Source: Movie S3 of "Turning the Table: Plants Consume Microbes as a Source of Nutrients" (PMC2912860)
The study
The authors incubate roots of intact tomato and Arabidopsis plants with non-pathogenic, non-symbiotic microbes (E. coli Bl21 or the yeast S. cerevisiae) that express green fluorescent protein, and ask what happens between the microbes and the roots.

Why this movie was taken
It belongs to the basic microscopy of roots after exposure to microbes. It shows a tomato root incubated with E. coli Bl21 expressing GFP (green marks the bacteria; no fluorescent marker in the plant is described). In the standard tomato protocol, bacteria were added to aerated hydroponic culture overnight (about 12 h), then roots were washed in deionized water and viewed by confocal laser scanning microscopy (488 nm excitation, 505-530 nm detection). The grey background appears to be a transmitted-light image, though the paper does not say so. Single panel, 7 frames, no printed clock or scale bar; frame interval and scale are not given. The text treats it as a recording of live root.

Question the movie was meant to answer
Where are the bacteria relative to the root cells, and is there any movement that tells whether the plant cells are alive?

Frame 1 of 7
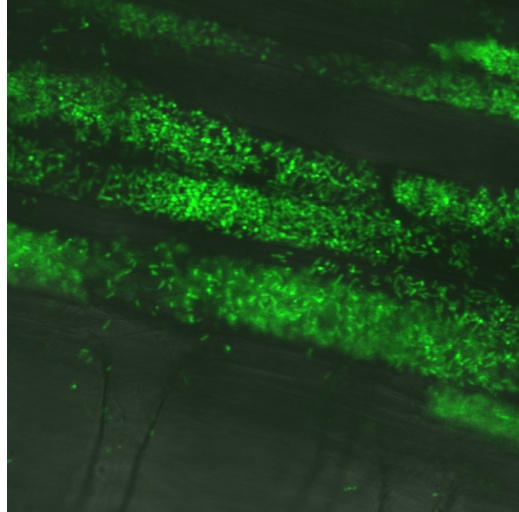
A tomato root epidermis is being filmed after incubation with E. coli that make GFP, probably overnight as in the standard protocol. The epidermal cells lie in long files, and one sends out a root hair: its two side walls flare at the base and narrow to a tube about four to five rod lengths wide. Other hairs beside it are blurred. In a living epidermal cell, a thin layer of cytoplasm surrounds a large vacuole, and myosins moving along actin drive streaming. The cell wall normally keeps particles as large as a bacterium out.

The bacteria have already colonized the root heavily, but unevenly. Individual GFP-bright rods crowd into elongated bands that follow the cell files, with almost empty strips between them, while the hair carries only a few, mostly on its walls. In the transmitted-light background, wall lines tend to run beside the bands, and a cross-wall lies in the dark gap that breaks one band. This fits bacteria filling cell-shaped spaces better than grooves above the side walls. Yet another cross-line passes under a second band without interrupting it, so walls and bacteria may lie at different depths, and mucilage over cell faces remains possible.

The retained GFP shows that the rods are largely intact, but says nothing about plant viability. Directed flow along a cell would suggest streaming, whereas jitter could be Brownian. B strains such as BL21 are deficient in flagella (PMC7907004), so swimming is unlikely.

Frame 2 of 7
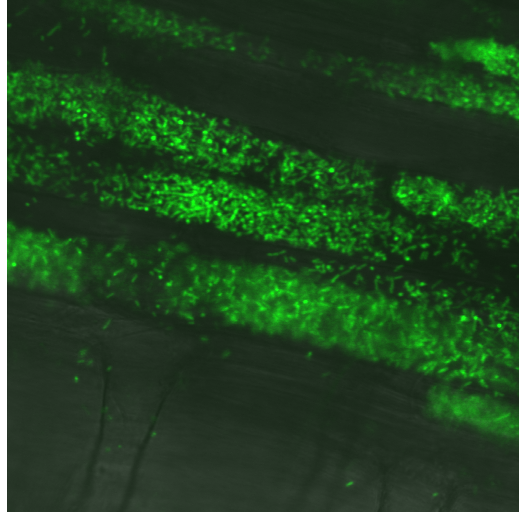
The bacteria are loose enough to move inside the bands, while the root around them stays still. Within each crowded band most rods have changed position and orientation, so the pattern no longer matches rod for rod. Yet the bands keep their edges, and the walls of the root hair and the few rods on them have not moved, so root drift cannot explain the reshuffling, though a slight focus change could add to it. Not every bacterium is loose: a dense, very bright clump on the side of the root away from the hair keeps its form, so its rods are probably stuck together or to the root.

This suggests bacteria suspended in fluid within bounded spaces rather than glued in a rigid biofilm, apart from that clump. The group beside the dark gap keeps a smoothly rounded end facing the cross-wall, which favours cell-shaped compartments but does not prove they are intracellular.

No band shifts as a whole along its file. Brownian tumbling would be enough; streaming remains possible, because rods this crowded cannot be followed across one unknown interval. Plant viability is still undecided.

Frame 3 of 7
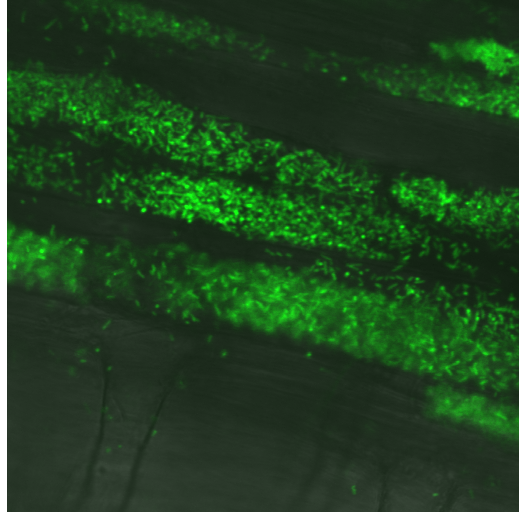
The bacteria keep reshuffling locally without travelling along the root, which looks more like thermal jostling in fluid than cytoplasmic streaming. Rods throughout the dense bands have again changed position and angle, yet the bands keep almost the same limits and no group has advanced along its file. A few rods in the sparse lane between two bands remain near their earlier places. Beside the root hair, separate rods have shifted by up to about half a body length and turned, while those on the hair walls, probably stuck to them, have not moved. A rod outside the bands can therefore turn too, so such motion does not require living plant cytoplasm.

In the upper band, rods now trace a clearer arc around a rounded cluster, where an edge was already present. No wall line runs along this arc in the transmitted-light image, so it may be chance packing, although an unseen membrane could also hold it. Stable limits still favour confinement. Slow or back-and-forth streaming could be missed at this unknown interval, so plant viability remains undecided.

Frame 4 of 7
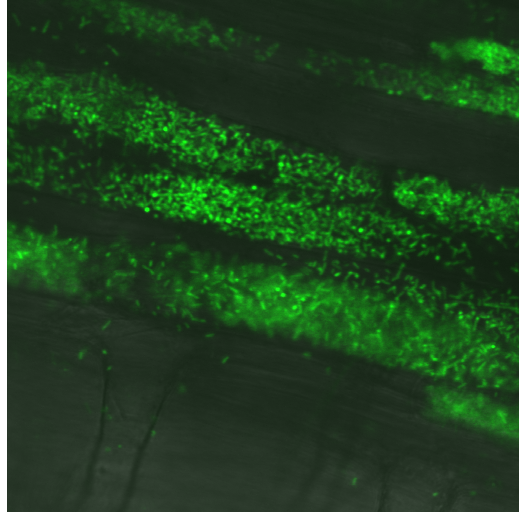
The bacteria keep tumbling within the same confined zones, and still nothing shows transport along the root cells. Rods in the two crowded middle bands have rearranged again, yet the bands keep their outlines. In the deeper, blurred band a few bright dots have appeared, probably rods that tipped end-on or drifted into the focal plane, so the motion seems to be three-dimensional.

The arc I noted in the last frame has largely broken up, so it was more likely a passing alignment of rods than a lining on a fixed curved wall. By contrast, that cluster's abrupt edge facing the neighbouring dark pocket persists, as does the rounded end beside the dark gap. Only the second has a wall to explain it: a cross-wall stands in the gap in transmitted light, with rods stopping on both sides. No such line crosses the file at the pocket's edge, so a membrane or loose packing is as likely there.

Beside the root hair, one rod that looked like a dot now lies lengthwise, so free rods outside the bands also rotate. Brownian motion remains sufficient, and neither bacterial entry into living cells nor plant viability is established.

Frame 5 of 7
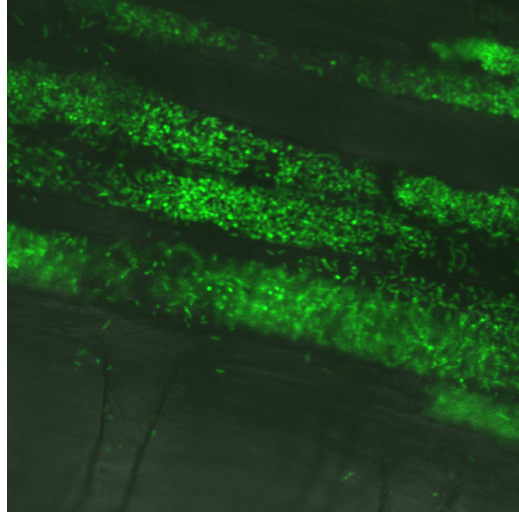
The bacteria are still mixing within their zones, and again no band advances along the root. The clearest new evidence comes from outside the bands. Beside the hair base, a likely single rod has moved by slightly more than its own length and turned; its neighbour nearer the root has moved by about half a length and tilted, and a third rod farther out has also shifted and turned, while those on the hair walls stayed put. Such free rods could be moved by diffusion or slight fluid drift, so similar steps inside the bands would not need plant actin and myosin.

In the upper middle band, a few rods again lie apart within the nearly empty pocket, as a few did earlier, so at least part of it is open to bacteria rather than solid. The abrupt edge on its far side holds, running across the file, but no wall is seen there.

At the sparse end of the deepest band, a smooth, hazy arc beside a rounded hollow has become easier to see over the last few frames. It may be blurred bacteria packed around something they cannot enter, such as a cell remnant. A long, thin thread in the next band persists, slightly tilted; it may be a filamentous bacterium or aligned rods. Bacterial entry and root-cell viability remain unproven.

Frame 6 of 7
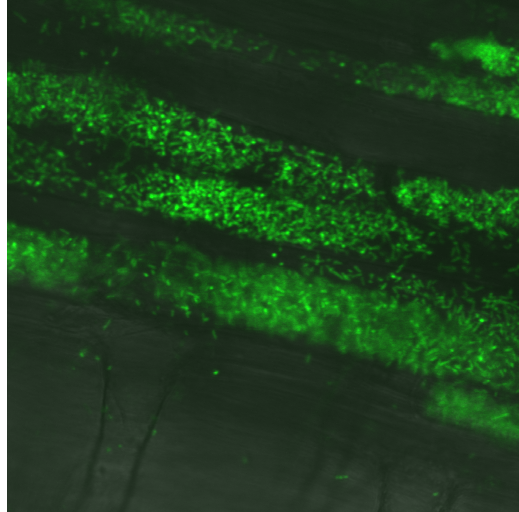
The bacteria keep tumbling in place, and the clearest motion is now rotation of separate rods outside the crowded bands. Below the deepest band, one rod has swung from lying along the root to lying across it, another beside the hair has shortened to a dot, probably by tipping end-on, and a third farther out has levelled. They turned in different ways and moved by only about half a body length at most, as expected of Brownian rotation and not of a shared current, while rods on the hair walls stayed put.

In the deepest band, the bright dots have mostly vanished while its outline holds, so those rods probably tilted or left the focal plane; the GFP signal as a whole dimmed far too little in this step to explain it.

The edge beside the near-empty pocket has frayed, with rods close to both sides and the cluster behind it thinner. Together with the lack of any visible cross-wall there, this makes an end wall unlikely; loose packing could explain the edge. The rounded end by the dark gap, where a cross-wall is visible, remains the better barrier candidate. No streaming is evident, and root-cell viability is still untested.

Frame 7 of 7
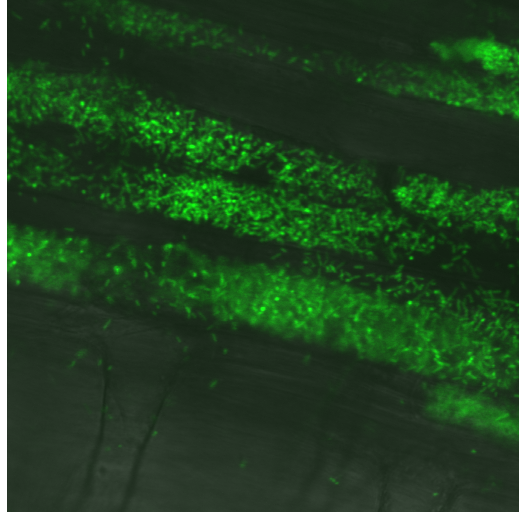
The bacteria end the movie as they began it, mixing within stable zones with no detectable net transport along the root. In the deepest band a few bright dots have returned within its unchanged outline, so the earlier loss was most likely rods tilting or leaving the focal plane. GFP has dimmed steadily, but only by about 9% since frame 1, in attached rods as well as in the bands, so this is probably photobleaching rather than digestion of bacteria.

Beside the root hair, one rod has shifted about its own length and gone from a dot to an elongated shape. If it is the same rod throughout, it has wandered about three body lengths away from the root since frame 2. Another farther out has moved by most of its length in a different direction and tilted, while rods on the hair walls stayed put. Brownian motion, perhaps with slight fluid drift, can explain this.

The near-empty pocket and the rounded hollow in the deepest band keep their places although rods around them rearrange, so something, perhaps a cell remnant, may partly exclude bacteria. The rounded end by the cross-wall has lasted too.

Overall, the movie supports mobile bacteria confined in cell-shaped spaces. It does not establish that they are inside cells, and with no clear streaming it does not show whether the root cells are alive. A wall-stained z-stack and a viability dye would test both.

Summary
E. coli making GFP have colonized this tomato root, probably during the standard overnight incubation, and most remain loose enough to move. In frame 1 they crowd into bands along the epidermal cell files, beside almost empty strips, while only a few rods sit on the walls of the one clearly seen root hair. From frame 1 to frame 7, rods within the bands keep changing position and angle, yet the bands hold their outlines and none advances along its file. The root and hair stay still, so root drift cannot explain the reshuffling. A dense, bright clump on the side of the root away from the hair keeps its form throughout, so some bacteria are held in place. Separate rods beside the hair shift by up to about one body length between frames and turn in different ways, while those on the hair walls stay put and are probably attached. Bright dots in the deepest band fade by frame 6 and some return in frame 7, so rods probably tilt or cross the focal plane. GFP dims steadily by about 9%, most likely through photobleaching. Brownian motion in bounded fluid, perhaps with slight drift, is sufficient. The frame interval is unknown, so only frame numbers can date these events.

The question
The movie answers this partly for location and not for viability. All frames show bacteria concentrated in stable, file-aligned spaces. Wall lines visible in transmitted light tend to lie beside the bands and carry less GFP than their surroundings, and a cross-wall stands in the dark gap with rods stopping on both sides. This favours cell-shaped compartments over grooves above the side walls. However, one other cross-line passes under a band without interrupting it, the depth of bacteria and walls is not known, and plasma membranes are not resolved, so living cells, dead cell lumens and mucilage over cell faces all remain possible. Movement is clear between successive frames, but it is local and undirected. Similar turning outside the bands (frames 2 to 7) shows that such motion does not need plant cytoplasm. Streaming would indicate living cells, but none is evident; fast or back-and-forth streaming could be missed, so its absence does not show death.

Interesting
First, neighbouring strips differ sharply in bacterial load throughout, and the root hair is almost free of bacteria. If the bands are cells, some may be damaged or more accessible. The difference is clear within this optical plane, its cause is not. A wall-stained z-stack with a viability dye would test it.

Second, two nearly empty places persist while rods around them rearrange: a pocket in the upper middle band and a rounded hollow at the sparse end of the deepest band, whose hazy rim becomes clearer from about frame 3. Single rods lie in part of the pocket in several frames, so it is not wholly solid; a cell remnant or gel may partly exclude bacteria. I am moderately sure both persist, but unsure why. Membrane, nuclear and mucilage stains, with fluorescent beads, could identify them.

Third, a long, thin thread about three to four rod lengths long lies in the next band, clearest in frames 2 and 7, tilting between frames. It may be a filamentous bacterium, perhaps stressed and failing to divide, or merely aligned rods. My confidence is low. A bacterial membrane and DNA stain, imaged at higher magnification, would separate these possibilities.

